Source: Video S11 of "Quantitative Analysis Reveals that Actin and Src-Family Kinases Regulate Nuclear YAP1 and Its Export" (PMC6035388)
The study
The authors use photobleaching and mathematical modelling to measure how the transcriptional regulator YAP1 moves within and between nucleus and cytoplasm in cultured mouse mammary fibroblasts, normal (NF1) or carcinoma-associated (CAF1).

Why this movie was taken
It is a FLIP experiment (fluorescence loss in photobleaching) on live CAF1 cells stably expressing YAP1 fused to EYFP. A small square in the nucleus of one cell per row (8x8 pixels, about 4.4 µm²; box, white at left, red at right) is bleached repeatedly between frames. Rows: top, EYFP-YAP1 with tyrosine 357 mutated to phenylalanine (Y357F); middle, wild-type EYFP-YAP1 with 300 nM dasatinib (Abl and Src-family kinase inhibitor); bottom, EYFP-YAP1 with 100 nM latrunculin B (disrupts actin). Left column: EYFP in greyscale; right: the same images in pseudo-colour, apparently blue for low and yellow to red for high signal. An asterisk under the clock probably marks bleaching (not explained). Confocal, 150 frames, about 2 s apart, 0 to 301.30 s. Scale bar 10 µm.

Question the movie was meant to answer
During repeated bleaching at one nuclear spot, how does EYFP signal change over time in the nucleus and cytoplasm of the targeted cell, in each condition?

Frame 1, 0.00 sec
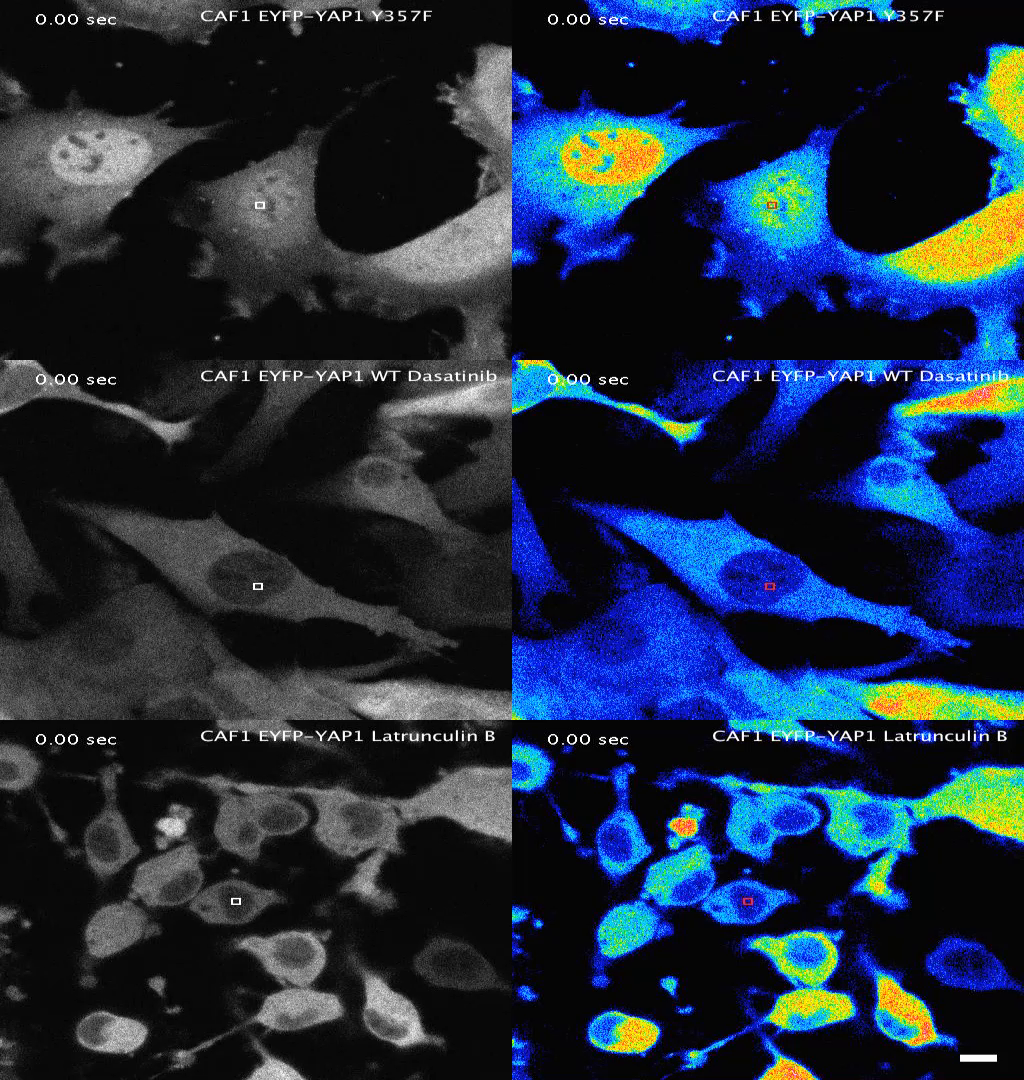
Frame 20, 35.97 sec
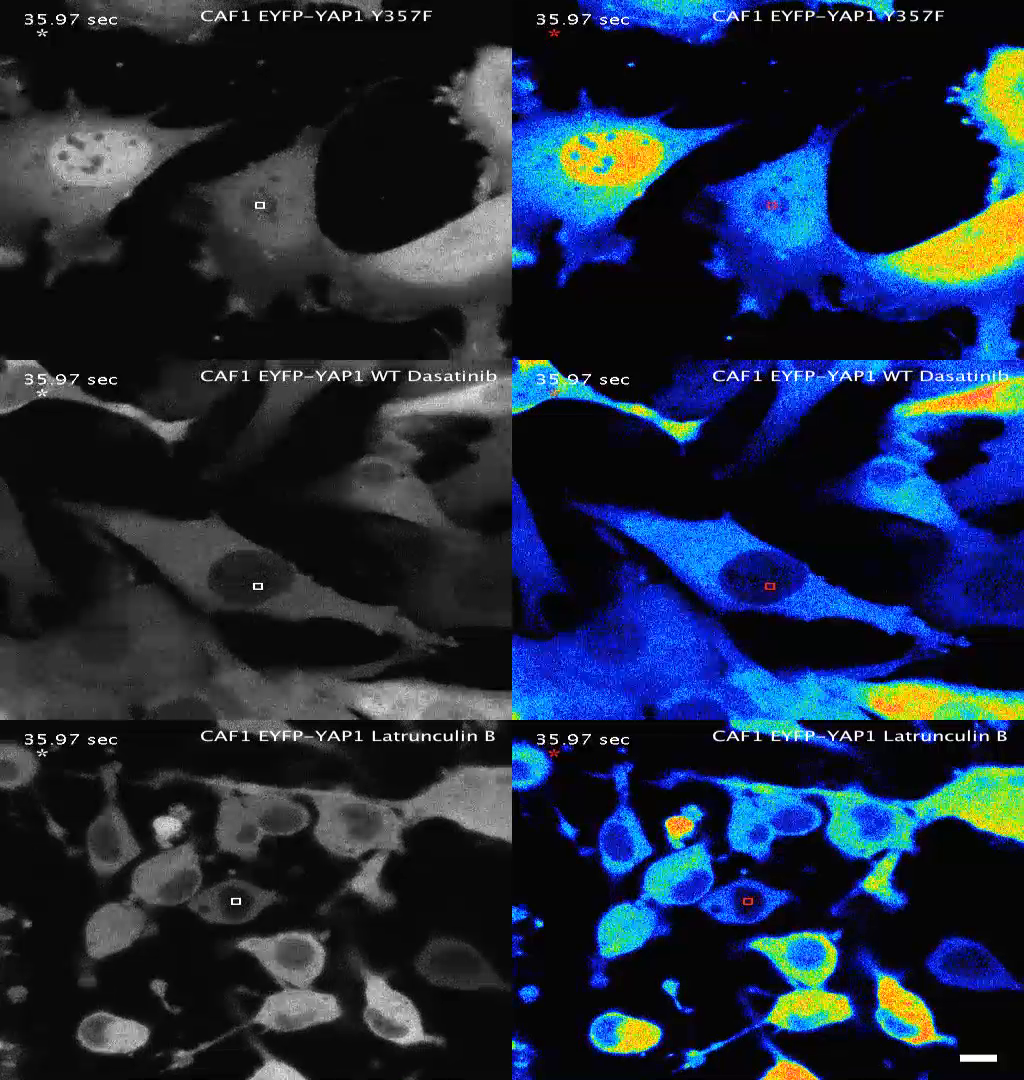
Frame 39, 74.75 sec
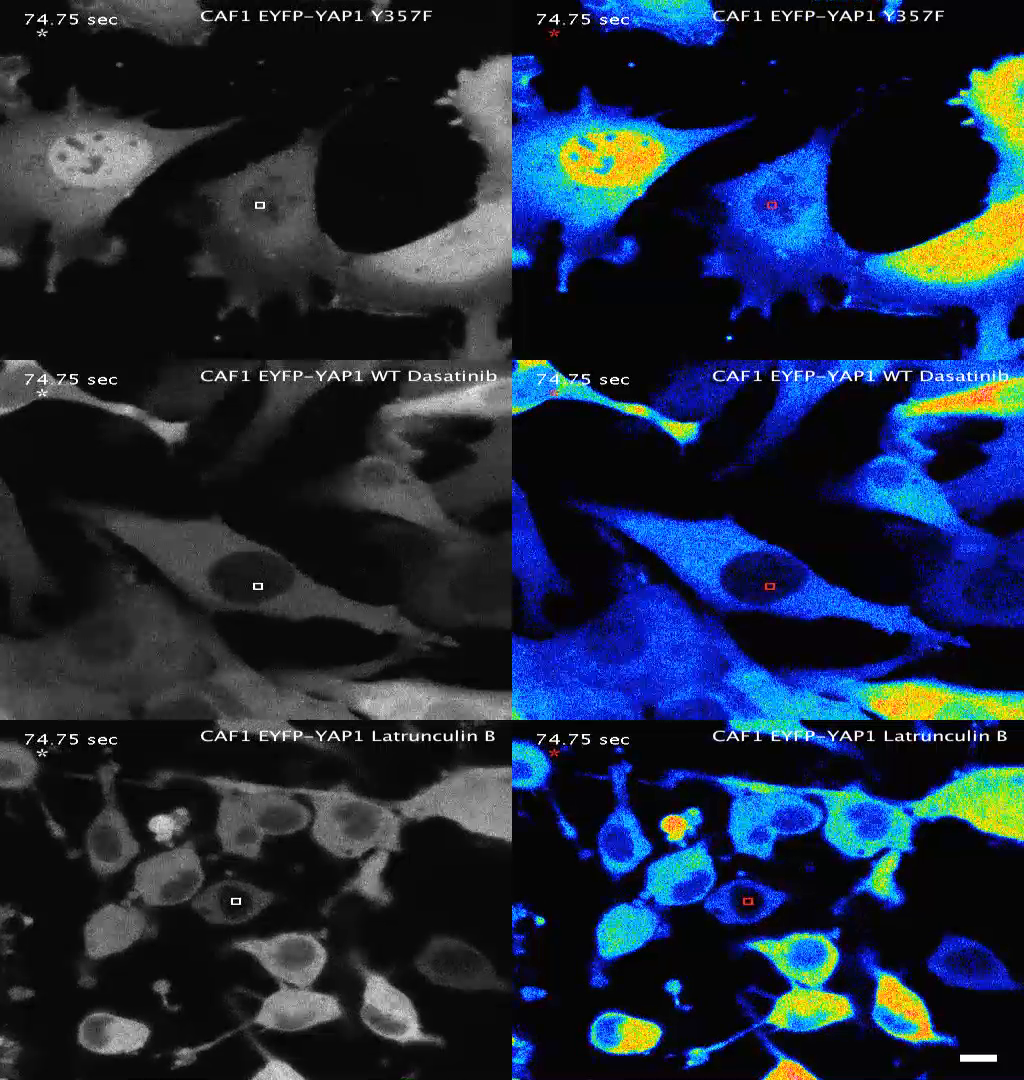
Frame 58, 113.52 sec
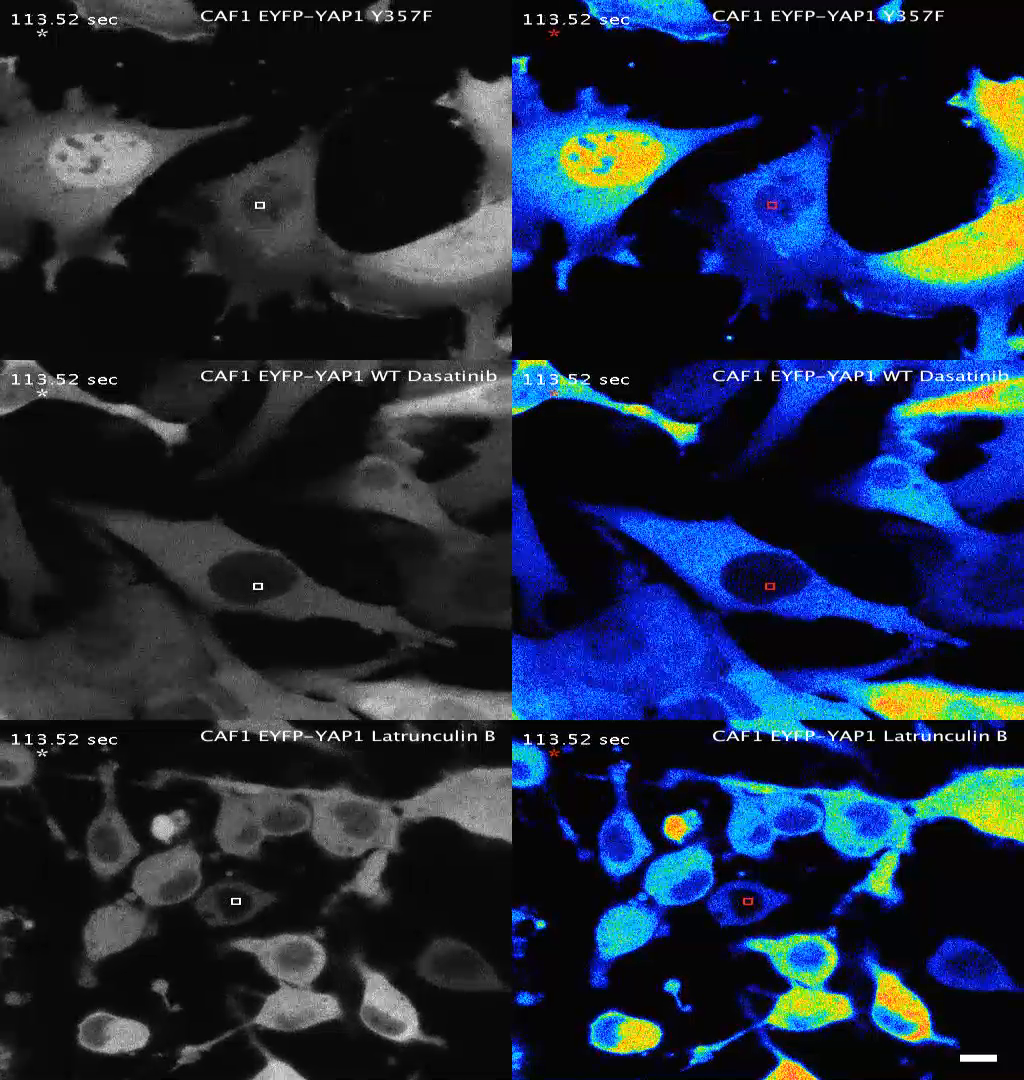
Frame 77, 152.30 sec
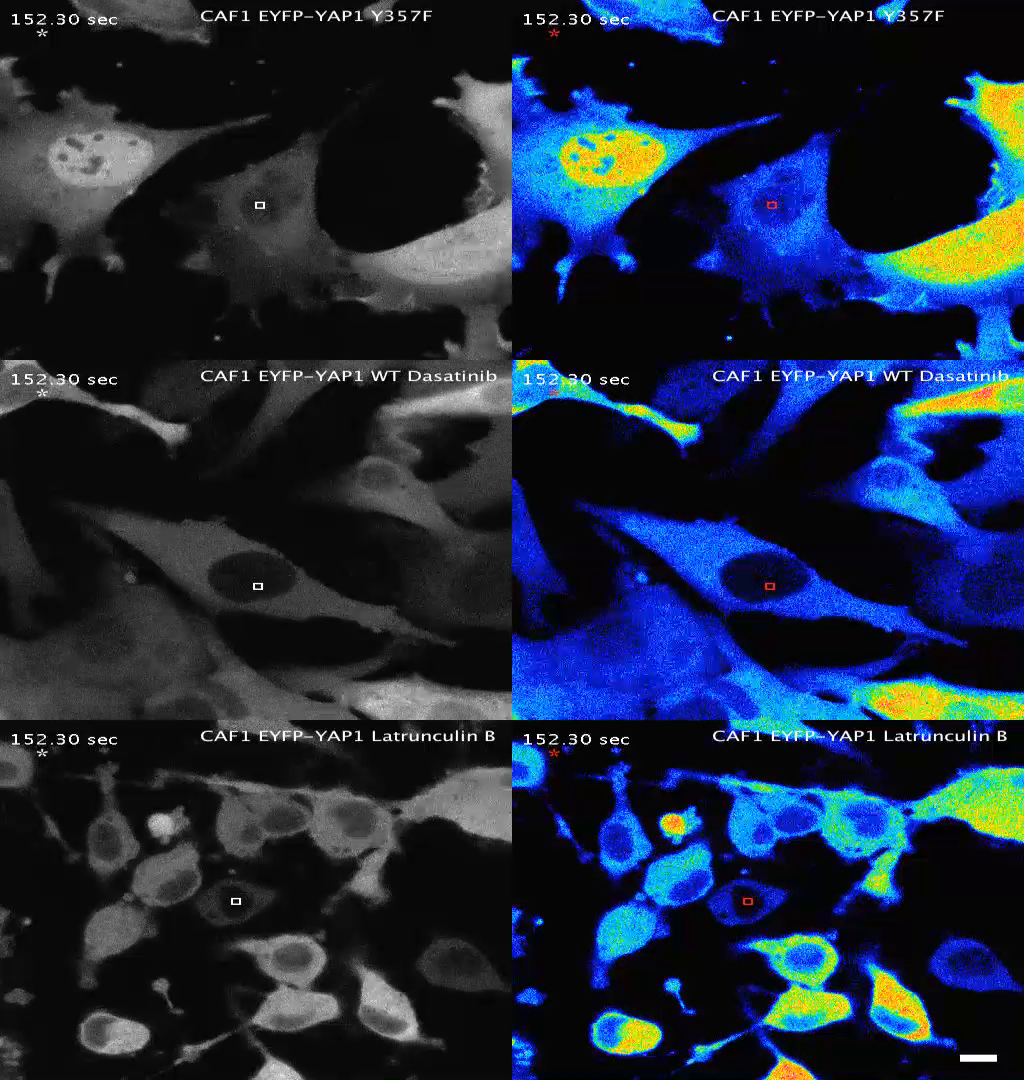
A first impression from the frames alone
The depth and pace of nuclear draining may argue against fast export in the dasatinib cell. Frames and notes: the dasatinib nucleus takes longest to reach half its start (about 85 s, against 73 s for Y357F and 46 s for latrunculin), settles at about a fifth of its cytoplasm, and that cytoplasm keeps about 74%. Established kinetics: in a well-mixed two-pool model, the nucleus-to-cytoplasm ratio starts near import/export and tends toward import/(export + bleaching). Export that rescues molecules before bleaching should therefore keep the ratio near its start. Inference: the clear further fall in ratio suggests that bleaching outpaces export here, favouring low import flux or cytoplasmic retention. The notes gave fast export equal weight, so this is a usable discriminator. Bleach efficiency, nuclear volume, background and focus could each overturn it.

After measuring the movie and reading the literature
One dasatinib cell's nucleus exchanges YAP1 slowly
In the one dasatinib-treated cell shown (1 of 1), bleaching removes glowing YAP1 from the nucleus faster than the cell exports it, and its fitted export is about as slow as in the one untreated carcinoma-associated fibroblast shown; the paper's 30 treated cells export faster on average, so this is probably just a slow-exchanging individual.

Not tested: whether dasatinib cells in general behave like this one. The movie holds one, no other dasatinib FLIP movie is available, and the paper's own 30-cell fit goes against the general inference.

YAP1 moves constantly between cytoplasm and nucleus. When one nuclear spot is bleached repeatedly, a nuclear molecule either leaves first or is destroyed, and new ones arrive from the cytoplasm. The reader argued that deep, slow draining speaks against fast export.

The observation holds for that cell (1 of 1). Its nucleus reaches half in 73-82 s, N/C falls from 0.45 to 0.18, and the cytoplasm keeps about 75%. The comparison values are wrong or ROI-dependent: Y357F 52-64 s, latrunculin 55 s. Some cytoplasmic dimming is not drain, and compression blurs the first 15 s.

The logic needs repair. The final ratio measures bleaching relative to export. It falls in 9 of 9 cells and bleaching exceeds export in 7 of 9, including NF1, which fits faster export and falls furthest, to 0.37. The paper's dasatinib mean falls equally far. Half-time alone also fails: CAF1 S94A takes 96 s with faster fitted export. Depth and pace must be fitted together.

Doing so, a spatial model gives export of 0.0097/s for dasatinib, 0.0108 for CAF1, 0.025 for NF1 and about 0.05 for latrunculin, open above. A simpler fit gives 0.0090 for dasatinib and 0.0087 for CAF1 with overlapping intervals, also without the early frames. So in this one cell export is not visibly above that of the one untreated CAF1 cell, and effective import is about a third of it. Import and retention cannot be told apart; the cause is untested.

Several measurements count against leaning on this. NF1 5SA and NF1 S94A are not placed well by my fit. Models misfit when diffusion is fixed. Converted to my units, the paper's dasatinib median is only about 0.015/s here, and the CAF1 example lies at twice its group median, so the control may be unusually fast.

The displayed cell also drains more slowly than the paper's mean (about 45 s by eye) and its paper-like export, 0.021-0.028/s, is low in the plotted range. Import and export rise and fall together among untreated cells, which would make a cell slow in both directions ordinary if it also holds under dasatinib.

Conclusion: bleaching outpaces export in this cell, which is probably a slow exchanger. The draining and the separated rates are already in the source paper (Fig 6G-I). All that is left is that the example cell is not typical of its group.

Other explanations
1. Export is raised but video or model understates it (about 20%). For: the paper's dasatinib mean N/C falls equally far, yet fits give high export; corrected for bound YAP1 and boundary fraction, its median 0.0441/s is only about 0.015/s in this large nucleus, and the same conversion puts the CAF1 example at twice its median (0.0108 vs 0.005), so the control may be a fast cell. Against: fit error 0.032 at 0.0093/s, 0.043 at 0.0165/s, with systematic misfit in both.
2. Drug-wide lower import or retention with unchanged export (about 5%). For: this one cell against one CAF1 cell. Against: 30-cell medians, import 0.0211 vs 0.0168 (n.s.), export 0.0441 vs 0.0183.
3. Weak bleaching, focus or display artefact explains the pace (about 10%). For: dim signal, codec freezing. Against: fitted bleach rate matches CAF1 WT (0.0131 vs 0.0138); dropping early frames changes little.
4. A falling ratio alone proves slow export: rejected. NF1 falls furthest (0.37) while fitting faster export.

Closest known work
PMC6035388 (opened, the source, nearest): same FLIP, with import, export and bleaching separated by PDE in 30 dasatinib cells. Same: the draining and the N/C fall. Different: group export is raised. Left as new: only that the single displayed cell fits low in its group.
PMC3557157 (opened, passages): quantitative FLIP of eGFP with the nuclear envelope as a barrier; same method logic, no YAP1.
PMC10605228 (opened, passages): review restating the source as regulation mainly of export.
PMC9578710 (opened, only general passages returned): YAP PDE shuttling model in liver injury.
PMC6251892, PMC8897400, PMC7486942 (not opened, abstracts only): TAZ import/export, Importin-7 and YAP import, YAP localisation resets; leads only.

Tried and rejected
Two-pool fit with free volume ratio and imaging loss: parameters hit bounds, so the nucleus was driven by measured cytoplasm instead. Cytoplasmic loss as import flux: rejected, untargeted cells also dim. Latrunculin with D fixed at 8 or free: export 0.26 or 0.085/s, so only 'fast' is claimed. Half-time alone as a test: rejected (CAF1 S94A 96 s). The pace-with-fixed-end-ratio calculation is well mixed: 0.009/s predicts 60 s and 0.005/s 93 s against 73-82 s measured, while the spatial fit misfits too unless D is freed to about 2-3. NF1 5SA and S94A published contrasts not well recovered. Three movie slots unused: remaining files are described as FRAP or long time-lapse.

